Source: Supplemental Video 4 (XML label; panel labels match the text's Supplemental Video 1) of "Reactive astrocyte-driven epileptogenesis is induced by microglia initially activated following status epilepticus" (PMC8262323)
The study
The authors induce status epilepticus (SE, a prolonged seizure) in mice with pilocarpine and examine microglia, astrocytes and later seizure susceptibility in the hippocampus.

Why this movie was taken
It compares astrocyte calcium activity in acute hippocampal slices, CA1 stratum radiatum, imaged by two-photon microscopy. Brightness in the greyscale image reports calcium, most likely with the dye Fluo-4 (the paper uses it for this comparison). Three panels, left to right: 'Cont', wild-type control; 'D 27', wild type, apparently 27 days after SE; 'IP3R2KO D28', a mouse lacking the IP3 receptor type 2, apparently 28 days after SE. The paper measures signals in astrocyte somata. Scale bar 20 µm. No clock is printed and the frame interval is not stated.

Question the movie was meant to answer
Do the size and frequency of astrocyte calcium signals differ between control, post-SE and post-SE IP3R2-knockout slices?

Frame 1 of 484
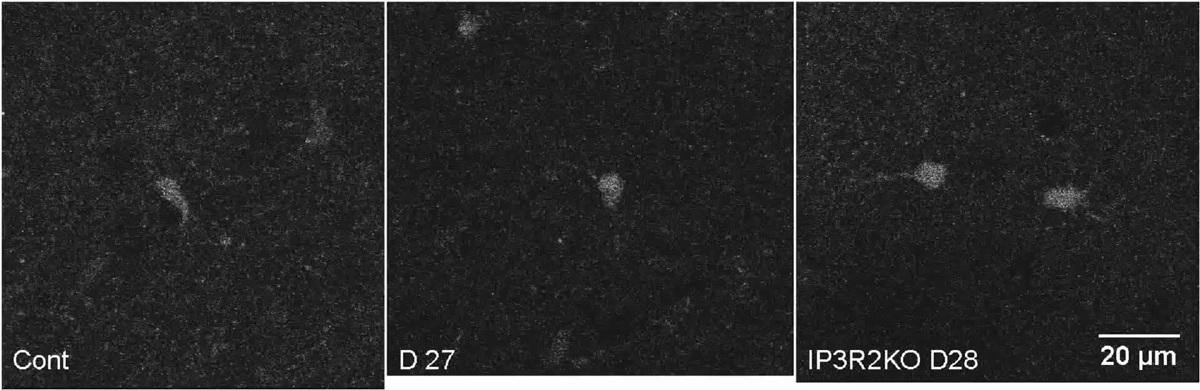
The astrocytes in these three slices cannot yet be sorted into resting and active, because one frame may catch a cell partway through a signal. The post-SE soma at the centre of its slice is the brightest there and could be such a case; the others are modestly brighter than the surrounding neuropil. Stratum radiatum is mainly dendrites and synapses of CA1 pyramidal neurons, and astrocytes send fine processes among them. Here the dye resolves mostly somata: one elongated cell and a fainter neighbour in control, the compact soma with a hint of thin processes plus dimmer cells in the post-SE slice, and two somata with short stretches of process in the knockout.

In astrocytes generally, transmitters such as ATP or glutamate act on Gq-coupled receptors, phospholipase C makes IP3, and IP3 opens IP3R2, the main release channel on their endoplasmic reticulum. Calcium floods the cytosol, then pumps return it to the store or expel it. Knocking out IP3R2 removes most of this somatic release, while IP3-independent local signals in processes can remain (PMC4228853).

The comparison therefore asks whether astrocytes are more or less excitable weeks after SE, and whether any such change needs IP3R2. Resting brightness cannot answer this, because Fluo-4 intensity also depends on dye loading and depth; each cell's rises over its own baseline will matter.

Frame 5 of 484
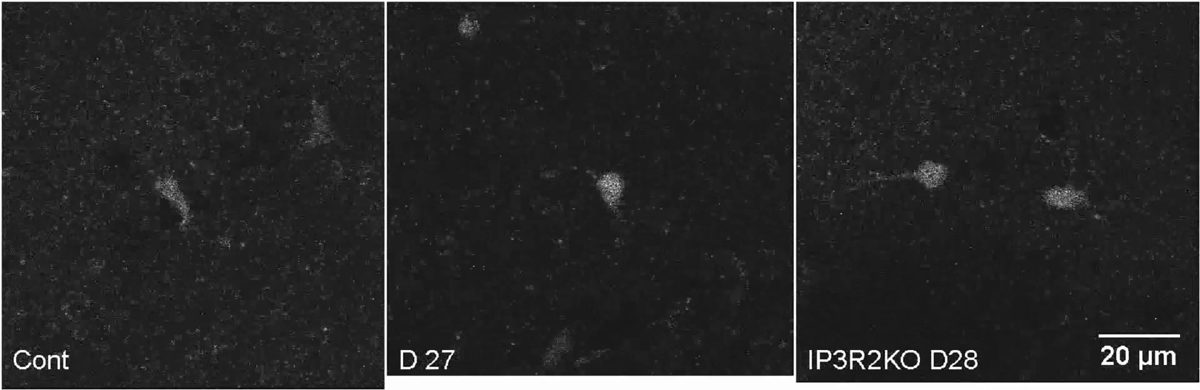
The post-SE astrocyte at the centre of its slice has begun a calcium rise. Its soma holds steady for four frames, then brightens by about a quarter in the latest one, and the tapering base where a process leaves it is filled in, while the small astrocyte above it stays as it was. The likely source is IP3-driven release from the endoplasmic reticulum, spreading through the soma. Only the last frame carries the step so far, but it is larger than the flicker of the other somata. The general crispness gained in all three slices as background grain fades is a compression effect and does not explain it.

The control and knockout astrocytes show no somatic rise beyond that general change, and the knockout cell's visible process shows no travelling signal. Five frames of quiet say little about frequency, since spontaneous somatic signals in astrocytes are typically sparse, lasting seconds or longer. They mainly give each cell a baseline.

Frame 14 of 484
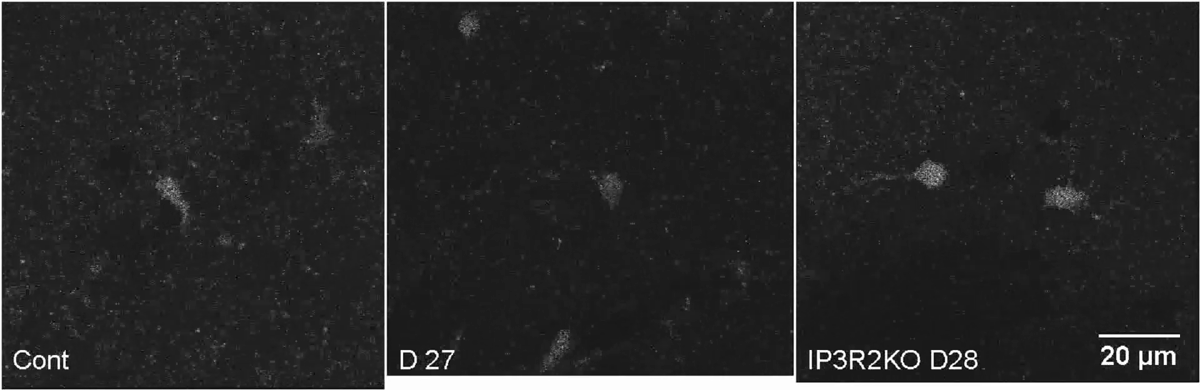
The post-SE astrocyte at the centre of its slice has cleared most of the calcium from a brief signal. Its soma peaks at frame 6, falls steeply through frame 10 and is much fainter by frame 14, with its outline unchanged. SERCA pumps are probably returning calcium to the endoplasmic reticulum while plasma-membrane pumps expel the rest. The rise at frame 5 was therefore near its peak, and the cell was probably already elevated in the first frame, so its baseline should be taken from the present level or lower.

Meanwhile the astrocyte at the lower edge of the same slice, roughly 33 µm away beside a dark strip that is probably a capillary, has been raised since frames 5 to 6, to about twice its starting level over the neuropil. It begins as the central cell peaks, so a shared input or spread through gap junctions or ATP is possible, but one pair cannot show it. The upper astrocyte stays nearly steady, which argues against bleaching or a focus shift.

The control and knockout somata stay within their frame-to-frame flicker. For the knockout this is consistent with lost IP3R2 release, but the quiet control makes it uninformative so far.

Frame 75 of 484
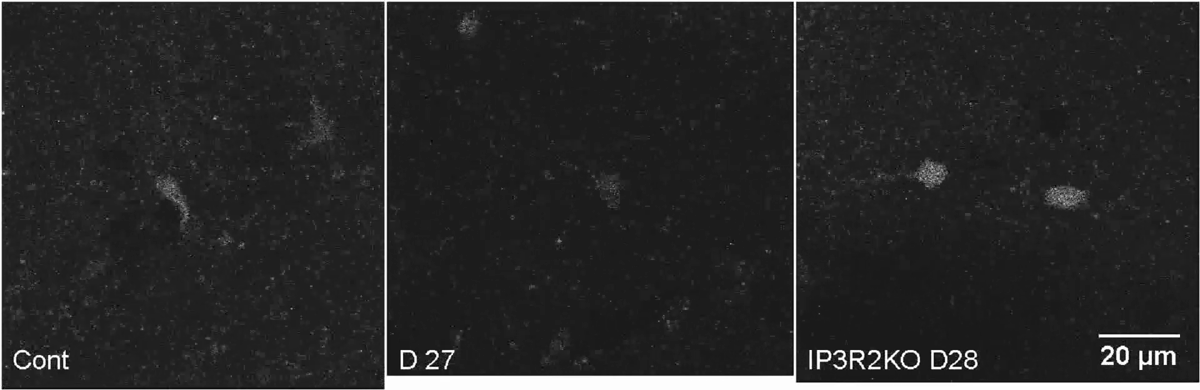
The post-SE astrocyte at the lower edge has finished its own calcium rise. It climbs further after frame 14, peaks at frame 16, falls by frame 20, lingers and reaches rest by about frame 30. The central astrocyte also sinks a little further and levels off at about the same time. A fall that slows to a plateau is what pumps restoring resting calcium would produce. Bleaching fits poorly, because the upper astrocyte and the knockout somata hold much of their brightness. The lower-edge cell then gives a small, short rise around frames 51 to 57, too weak to be regenerative. Neither cell gives another full signal by frame 75.

The clearest knockout event is in a process and not a soma: between about frames 43 and 53 a thin process running roughly 10 µm from one knockout soma brightens, then fades, while its soma shows no matching transient. This is probably a local calcium signal independent of IP3R2, of the kind reported in processes of other knockout astrocytes (PMC4228853).

Control somata show no distinct transient. Two signalling cells in the post-SE slice hint at greater activity, but so few cells cannot establish a frequency. The knockout's brighter somata need not mean higher calcium, given unequal dye loading.

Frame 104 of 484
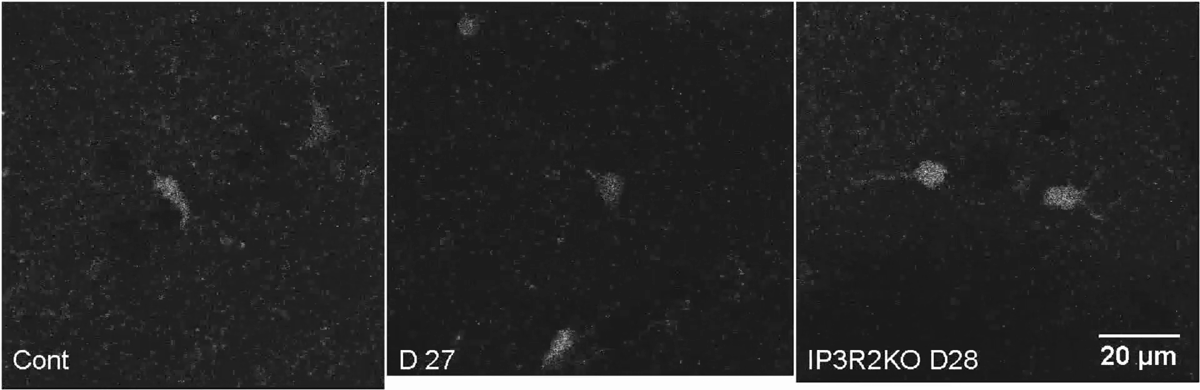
The post-SE astrocyte at the lower edge is firing a second full somatic calcium signal. Its soma stays near baseline through frame 102, then climbs to several-fold above it by frame 104, so the rise took about two frames, against roughly fifteen for its earlier recovery. Fast release with slow clearance is typical of store-driven signals: IP3 sensitises its receptors, and the first calcium released promotes further opening until the soma fills. IP3R2 is the likely channel, though this slice alone cannot show that. The repeat also means its stores had refilled enough to release again.

The central astrocyte brightens slightly from about frame 101, with the base of its process more distinct. That could be the start of a signal shared with its neighbour, but so small a step does not establish it.

Control somata stay quiet. Below the broad control soma, however, a patch of fine neuropil brightens around frames 90 to 98 and fades again, probably a local signal in astrocyte processes that does not reach a soma. Knockout somata show no transient either, although their processes become easier to see. That could reflect calcium entry independent of IP3R2, or merely clearer rendering of faint structures by the video compression.

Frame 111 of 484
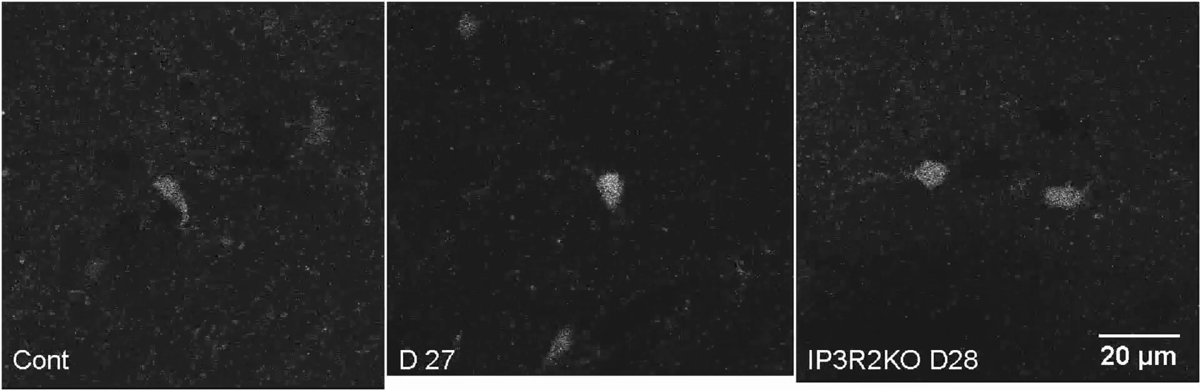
The central post-SE astrocyte is now firing its own second somatic signal, confirming the rise suspected at frame 104. Its calcium builds slowly through frame 110, then jumps across the whole soma at frame 111. A slow foot followed by an abrupt rise is what regenerative release would produce: calcium primes IP3 receptors until enough open together, probably IP3R2 here. Its process shows faintly around frames 106 and 107, before the jump, hinting that calcium rose there first, but this is close to the noise.

The lower-edge astrocyte peaks near frame 105 and is already clearing calcium as its neighbour climbs. In the opening episode the central cell led; now it follows. That reversal argues against a fixed pacemaker cell, but fits either independent firing or coupling that can run both ways.

Control and knockout somata show no transient. The knockout processes, clearer at frame 104, fade again, so that change does not support sustained calcium entry.

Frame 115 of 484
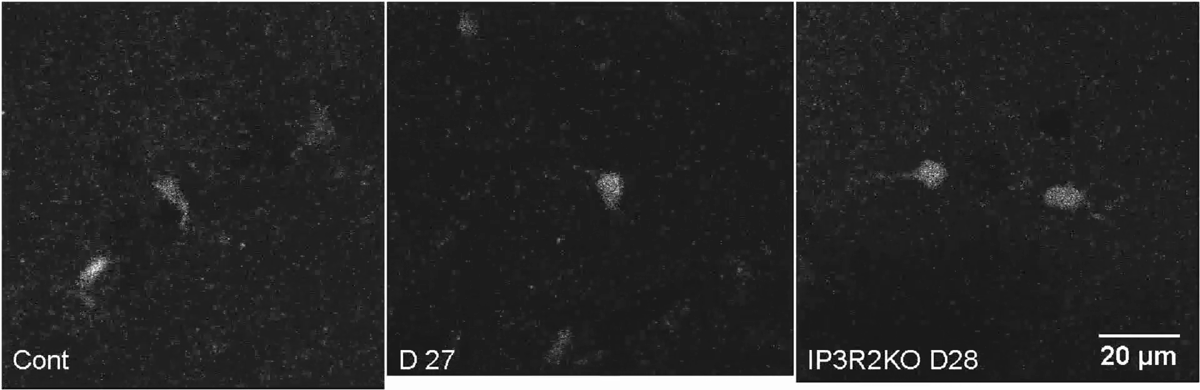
A control astrocyte is now firing a large somatic calcium signal, the first clear one in that slice. Its soma, barely above background through frame 112, rises at frame 113, jumps at 114 and is brightest at 115, so resting tissue can also produce a steep, regenerative rise, probably IP3R2-driven. A patch just beyond the soma brightens from frame 114, probably a process sharing the signal; it follows the soma and does not lead it. The elongated astrocyte about 20 µm away does not respond, so the signal has not spread to it so far.

This cell was almost invisible at rest, so other silent astrocytes may go uncounted in any slice, and the control's earlier quiet partly reflected too short a sample.

The central post-SE astrocyte peaks at frames 111 to 112, then gives back about a quarter of its rise by 115 while staying high, so pumps have begun to gain on release. Its lower-edge neighbour keeps clearing. Knockout somata remain steady; a process on one shows more clearly, but it did so before without a somatic signal.

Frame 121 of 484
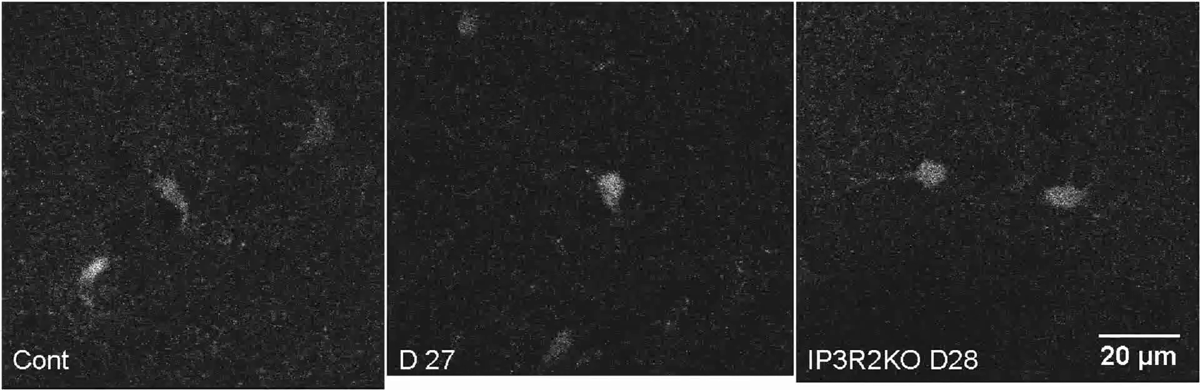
The two firing astrocytes, one in control and one post-SE, remain high, but in different ways. The central post-SE soma rises again from frame 116, peaks at 117 above its level at 111, then falls back by 121. This is a second pulse on a raised level, about six frames after the first, as expected if IP3 receptors close under high calcium, recover and reopen while IP3 persists. Faint signal also appears along the process below this soma from about frame 117, after the somatic jump, so calcium may be spreading outward, though it is close to the noise.

The control soma instead holds near its peak through frame 121, and its curved process becomes more continuous, which fits a signal shared along it. Such a plateau suggests that release from the store, perhaps helped by calcium entry, is roughly balancing the pumps. Its elongated neighbour still does not join in, weakening the case for spread between these cells.

The lower-edge post-SE astrocyte falls nearly to rest at frame 116, then turns up modestly by 121, probably a small further release.

Knockout somata show no transient. Frame 121 is grainier everywhere, probably a compression refresh, so its fine-process changes carry little weight.

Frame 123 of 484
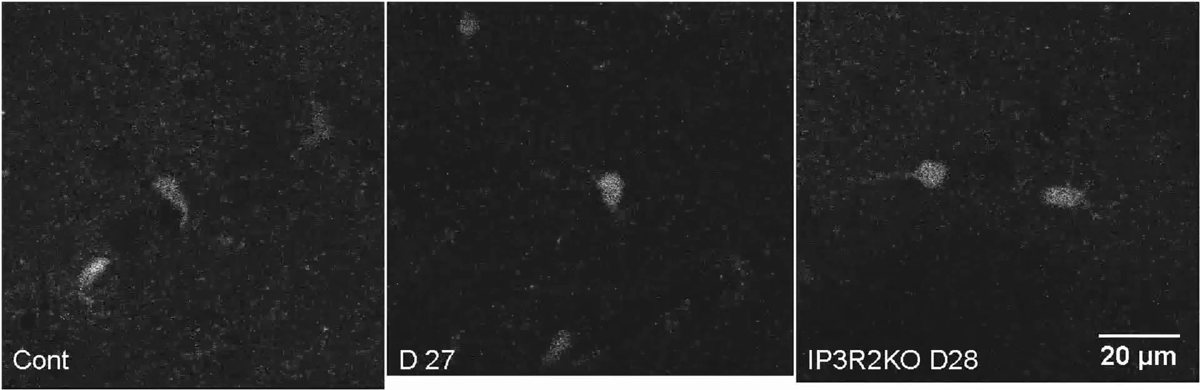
The two firing astrocytes, one in control and one post-SE, still hold most of their calcium, so these signals outlast their rises several-fold. The control soma climbed in about three frames and remains well above its resting level eight frames after frame 115, easing only slightly by frame 123. The central post-SE soma also dims a little, continuing the decline from its 117 maximum. Both cells are probably entering slow clearance, with pumps beginning to outpace release as IP3 falls or high calcium inhibits its receptors, but two frames of small change cannot separate that from flicker.

The elongated control astrocyte keeps its resting level, so its neighbour's signal still has not recruited it. The lower-edge post-SE cell holds its small renewed rise without building it into a full signal, and the knockout somata do not fire. The fading of the control cell's curved process coincides with smoothing of grain across all slices, so it is not evidence that calcium is leaving the process first.

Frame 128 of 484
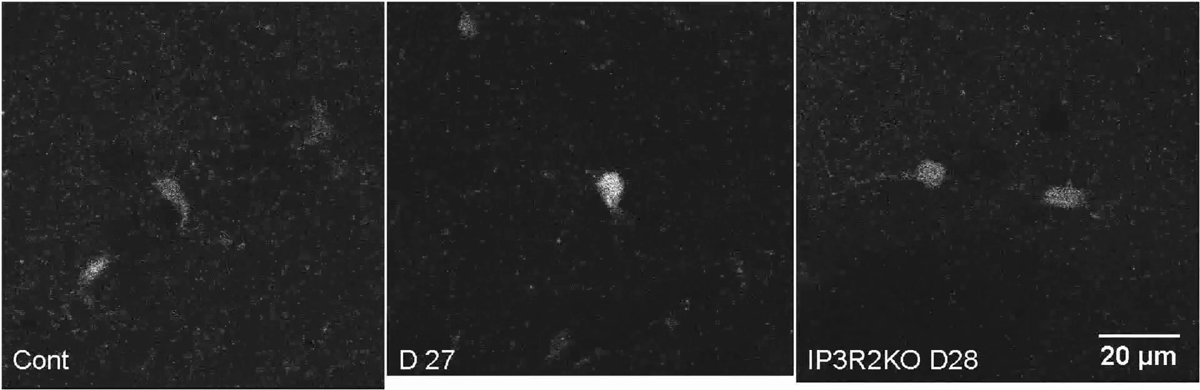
The central post-SE astrocyte is releasing calcium again before it has cleared its previous pulses. Its soma drifts slightly down to about frame 126, turns up at 127 and jumps at 128 to its highest level yet, when the base of its process also fills. The slow clearance suggested at frame 123 was therefore interrupted in this cell. About 11 frames after its pulse at 117, enough IP3 receptors have probably recovered from inhibition by high calcium, with IP3 still raised and the store not exhausted, for release to become regenerative again. A burst of calcium entry is an alternative. Such oscillation on a raised level matters for the study, since it could be scored as one long signal or several. Faint specks beside the soma before the jump are too weak to place its origin in a process.

The control astrocyte instead keeps dimming gradually, consistent with pumps now outpacing release. The lower-edge post-SE cell loses its small renewed rise and does not join its neighbour. Knockout somata stay steady.

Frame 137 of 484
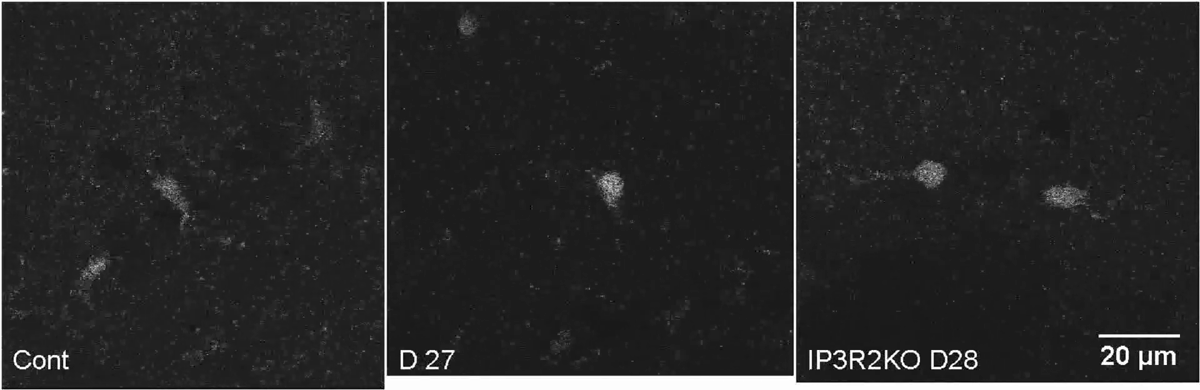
The central post-SE astrocyte is clearing the calcium from its largest pulse so far. Its soma stays near the new maximum through about frame 131, then dims, losing over 40% of its rise by frame 137 while still standing well above its resting level. The jump at frame 128 was therefore a brief pulse on a raised level, and pumps probably began to outpace release within a few frames as its IP3 receptors closed again. Faint signal sits at the base of its process around frames 129 to 131 and reaches further along it by 133 to 135. This would fit calcium spreading outward from the soma, as suspected at frame 121, but the specks remain near the noise.

The control astrocyte's recovery pauses: its soma holds level from about frame 129 to 135 before easing again, which suggests that some release or entry continues alongside the pumps. Over twenty frames after its peak, its soma and curved process still stand out, so long recovery is not peculiar to post-SE tissue. Neighbouring cells in both slices are not recruited, and the knockout somata show no transient.

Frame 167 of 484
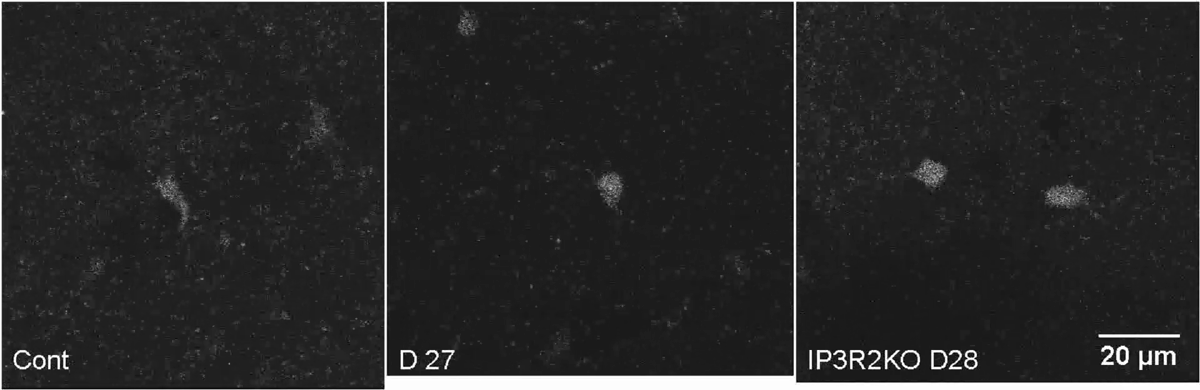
The central post-SE astrocyte is oscillating. After falling to frame 142 its soma does not level off but rises and falls repeatedly, with peaks near frames 146, 154 and 163 and troughs between them well above rest. Each swing lasts about eight or nine frames, and the peaks grow. This regular rhythm fits IP3 receptors that open, are shut by the calcium they release, recover and open again while IP3 stays raised, with the store reloaded between pulses. Calcium entry may help refill the store, but the movie does not report it.

The control astrocyte that fired at frame 113 shows no such rhythm and has cleared nearly all of its calcium. Its soma and adjoining process dim together in small steps, with no second pulse, and barely stand out from the neuropil by frame 167. Clearance took about fifty frames, against roughly three for the rise. Its elongated neighbour holds steady throughout, so bleaching does not explain the loss, and the signal ended without recruiting that cell.

Knockout somata show no transient. The process on one fades by frame 167, as faint processes there have before, so this is weak evidence of a calcium change.

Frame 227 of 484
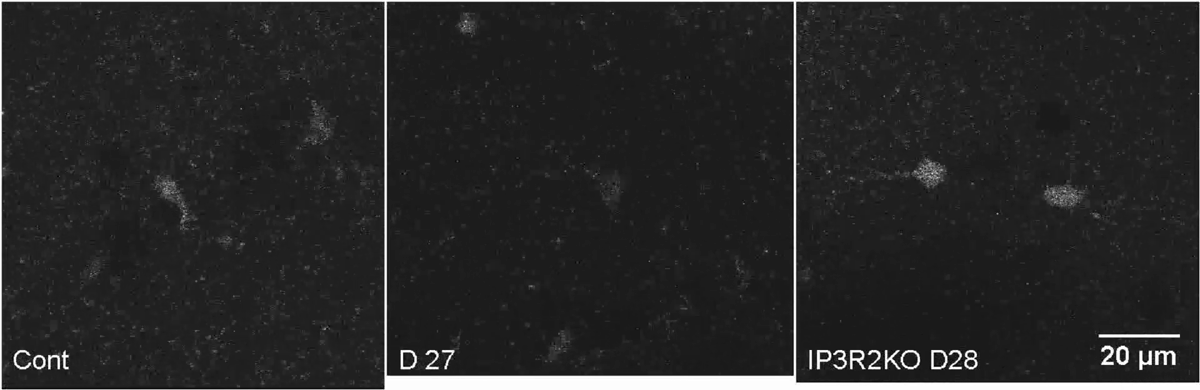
The central post-SE astrocyte has ended a long train of calcium oscillations and returned to rest. Its soma peaks again near frames 174 and 182, with a smaller last crest around 190, then declines to rest by about frame 215 and is a faint outline at 227. The crests since 146 come every eight to eleven frames, and the episode from the jump at 111 lasted about 100 frames, roughly twice the control cell's signal. Repeated release, not slow pumping alone, kept it going; IP3 probably then fell below the level needed to reopen its receptors. One cell per slice cannot show that SE prolongs signals or makes them oscillate.

The lower-edge post-SE astrocyte sits slightly above rest by frames 222 to 227, possibly beginning a third signal.

Control astrocytes stay near rest. Knockout somata give nothing like these pulses; one brightens by about a fifth over the neuropil at frame 193 for several frames, too little to separate from small movement. About 17 µm from that soma, a spot in the fine processes lights up around frames 170 to 174 and fades, probably a local signal independent of IP3R2.

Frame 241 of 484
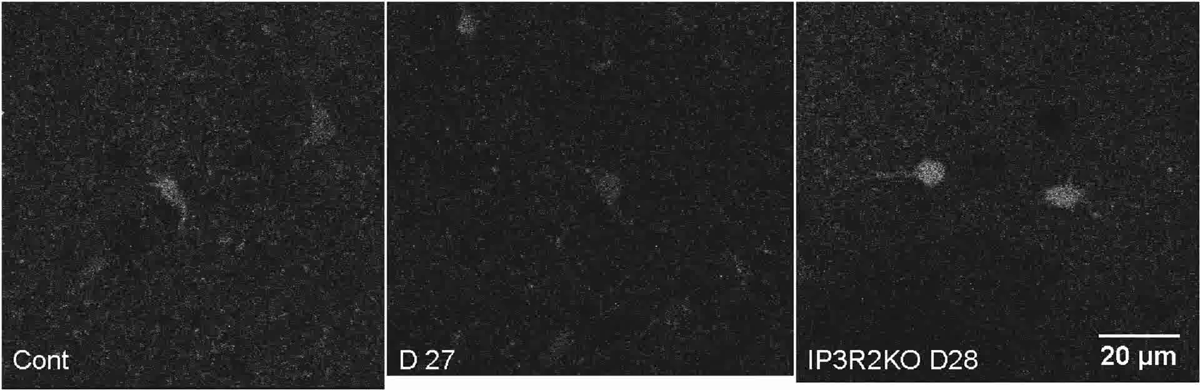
The lower-edge post-SE astrocyte does not build its small calcium rise into a third full signal. Its soma is modestly raised at frames 227 to 229, then fades from about frame 232 and is close to rest by 239. Unlike its steep rise before frame 104, this one stays small, so too few IP3 receptors probably opened for release to become regenerative before pumps removed the calcium. A slight focus change is less likely, since the upper astrocyte in that slice stays much the same. Where the scoring threshold sits would decide whether this counts as an event.

The central post-SE astrocyte stays near rest, so its long episode is over. Control astrocytes do not fire, including the one that signalled earlier.

Knockout somata remain steady. The process on one stays visible throughout, which suggests resting dye in a process near the focal plane more than a brief calcium signal; its sharper look at frame 241 coincides with grain returning everywhere.

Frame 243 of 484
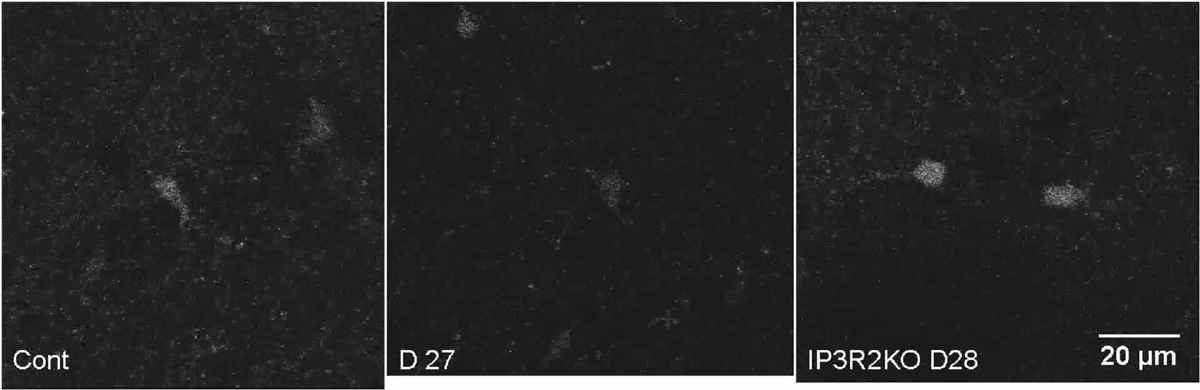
The astrocytes in all three slices stay at rest over these two frames, with no soma rising or falling beyond its flicker. In the post-SE slice, the central cell remains a faint outline about 130 frames after its jump at 111, so its store is not releasing again for now, and its lower-edge neighbour stays low after its small failed rise. A tiny spot to one side of that neighbour stands out slightly at frame 243. It could be a local calcium signal in a fine process, but it is near the noise and one frame cannot decide.

The knockout somata hold steady. The process on one thins and shows a gap next to the soma by frame 243, but background grain smooths out in every slice at the same time, so this is probably compression and not calcium leaving the process. It supports the view that this process's flicker carries little information about calcium entry.

